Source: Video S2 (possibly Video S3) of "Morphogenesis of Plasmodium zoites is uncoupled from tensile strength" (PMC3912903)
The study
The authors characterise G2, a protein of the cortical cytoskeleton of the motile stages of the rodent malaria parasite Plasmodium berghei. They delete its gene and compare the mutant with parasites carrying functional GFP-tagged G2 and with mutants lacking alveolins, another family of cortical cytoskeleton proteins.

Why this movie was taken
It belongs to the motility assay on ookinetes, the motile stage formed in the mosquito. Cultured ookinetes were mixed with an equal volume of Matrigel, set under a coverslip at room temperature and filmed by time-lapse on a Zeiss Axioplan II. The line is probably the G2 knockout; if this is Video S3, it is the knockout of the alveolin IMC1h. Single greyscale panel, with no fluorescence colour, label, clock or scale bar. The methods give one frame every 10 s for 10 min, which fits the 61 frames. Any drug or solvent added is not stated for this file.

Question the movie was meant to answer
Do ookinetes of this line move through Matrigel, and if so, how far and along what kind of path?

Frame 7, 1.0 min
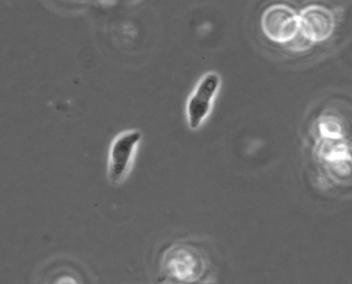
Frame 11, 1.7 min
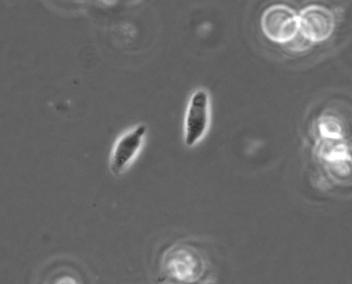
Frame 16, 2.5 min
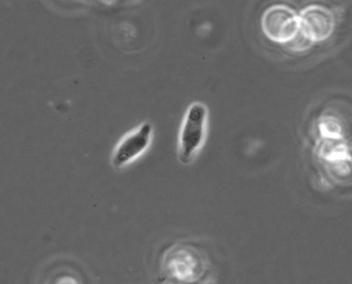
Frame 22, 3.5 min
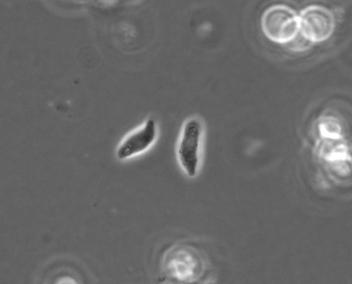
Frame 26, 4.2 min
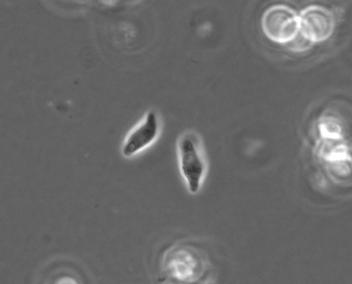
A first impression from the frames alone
Body curvature flips sides and the turning direction flips with it, as half a helical turn would look. At about 0.8-1.3 min the slower cell is bowed with its concave flank on one side, and its heading swings that way. From about 2.8 min the concave side is the opposite flank, and the heading then swings the opposite way. The cell therefore seems to turn toward its concave side in both phases. A fixed crescent rolled by about half a turn would do this, as would active or gel-imposed rebending. Wild-type ookinetes are known to corkscrew in gel. If this cell lacks a cortical protein, part of that behaviour may survive, which is more than the notes' 'no complete turn' conveys. The roll itself is inferred.

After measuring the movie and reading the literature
Mutant parasite switches bend, then turning direction
One slow malaria ookinete, probably lacking the cortical protein G2, changed the side its body curved towards and soon after reversed its turn, much like a slow part of the usual corkscrew motion, although rolling itself could not be proven.

Wild-type ookinetes are curved cells that roll about their long axis while gliding in gel, so they corkscrew. The first reader asked whether one cell, probably lacking the cortical protein G2, keeps part of this motion. Whether it truly rolls cannot be settled: there is no z-stack or surface marker, and my image tests did not decide it.

What is seen is real. The slower cell bends about 33 degrees to the right of its heading at frames 6-8, looks straight at frame 13 and bends 36 degrees to the left at frames 32-34 (by eye). Scatter is under 2 degrees and debris is almost still. It turns right until frame 20, then left by about 80 degrees. Bend and turning correlate at 0.82. This is one swing, though, and 6% of time-shifted controls do as well.

The pattern holds in 1 of 2 cells here and in 3 of 4 cells over three movies. Of seven bend flips in those three cells, six are matched by a turn reversal. The exception is the slow cell's second flip, which coincides with a constriction. The other cell here is nearly straight and shows no reliable link. The match is strongest in the G2/GFP cell, whose tips leave focus as its concave side switches, and weaker in the probable IMC1h knockout, where 17% of shifted controls do as well.

Residual corkscrewing is my best explanation, at 55%. End-to-end length stays constant through the flip, as rolling predicts, but on few frames. Against it, the cell bends one way while turning the other for seven frames, a dark shoulder shifts across the body without tracking bend, and a tip-focus test failed even in the positive control. In-plane bending of a soft cell remains at 40%. Sliding along a tunnel is contradicted by the tail sweeping sideways, and pivoting is not special to mutants. I drop my earlier idea of a longer lag in mutants: it ranges from one to seven frames by method.

The source paper already describes mild meandering of G2-KO ookinetes, like IMC1h-KO and less than controls; its Fig. 6 plots only speed. Published accounts of IMC1h mutants differ: straight or non-helical, or still mildly helical with smaller radius. What is left as new is a curvature record of one probable G2-KO cell. The cause and any role of G2 are untested.

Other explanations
(1) Active or gel-imposed rebending in the plane, without roll, about 0.4. For: neck and waist constrictions, shoulder offset not tracking bend, opposite senses at frames 13-20, reported loss of rigidity of IMC1h-KO ookinetes in Matrigel. Against: end-to-end length does not rise as the body straightens (weak); the similar G2/GFP cell shows depth changes at the switch. A mixture with roll is plausible. (2) Passive following of a tunnel, about 0.03: contradicted by the tail sweeping 28.9 px sideways. (3) Drift, splice or segmentation artefact, about 0.02: debris within about 1.2 px, even frame differences after the darker first frame, visible by eye. (4) Axis fit dragged by bending itself: unlikely in the slow cell (bend change vs turning r = -0.07), but may matter in the fast cell (-0.78) and sd4 (-0.42).

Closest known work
PMC6689960 (opened by passages), nearest: IMC1h domain-mutant ookinetes 'still possessed mildly helical movement albeit with a smaller radius', with biomechanics fundamentally the same; ookinetes rotate on their axis while moving. Same: residual helical motion in a misshapen cortical mutant, in Matrigel. Differs: IMC1h, not G2; trajectories, not body curvature. Left as new: a signed-curvature and turning record of one probable G2-KO cell. PMC3402405 (opened by passages): 84% of motile WT helical, all IMC1h-KO straighter, with drastic shape changes. PMC4286792 (opened by passages): 43 of 52 WT tracks helical, 0 of 39 IMC1h-KO; a contrary result for residual helicity. PMC8033522 (opened by passages): ookinete paths go from circular to linear with stiffer substrate; no side flip found. PMC3906025 (not opened, abstract lines): Toxoplasma corkscrew-like tracks in Matrigel and a cytoskeletal mutant.

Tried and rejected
Dark-threshold outlines fragmented bodies and were discarded. Watershed outlines failed in the fast cell, sd2 and later sd4, so halo outlines were used there; they understate bend, though the slow cell gives the same first flip with r = 0.72. Straightened granule images were too small to judge. Tip-focus test has no power in its positive control, and shoulder offset does not track bend. Longer lag in mutants: dropped as method dependent. Full helical cycle: rejected, the second flip coincides with a constriction and has no turn reversal. Pivoting as a mutant trait: rejected, the G2/GFP cell does it too. Handedness: not readable without z.

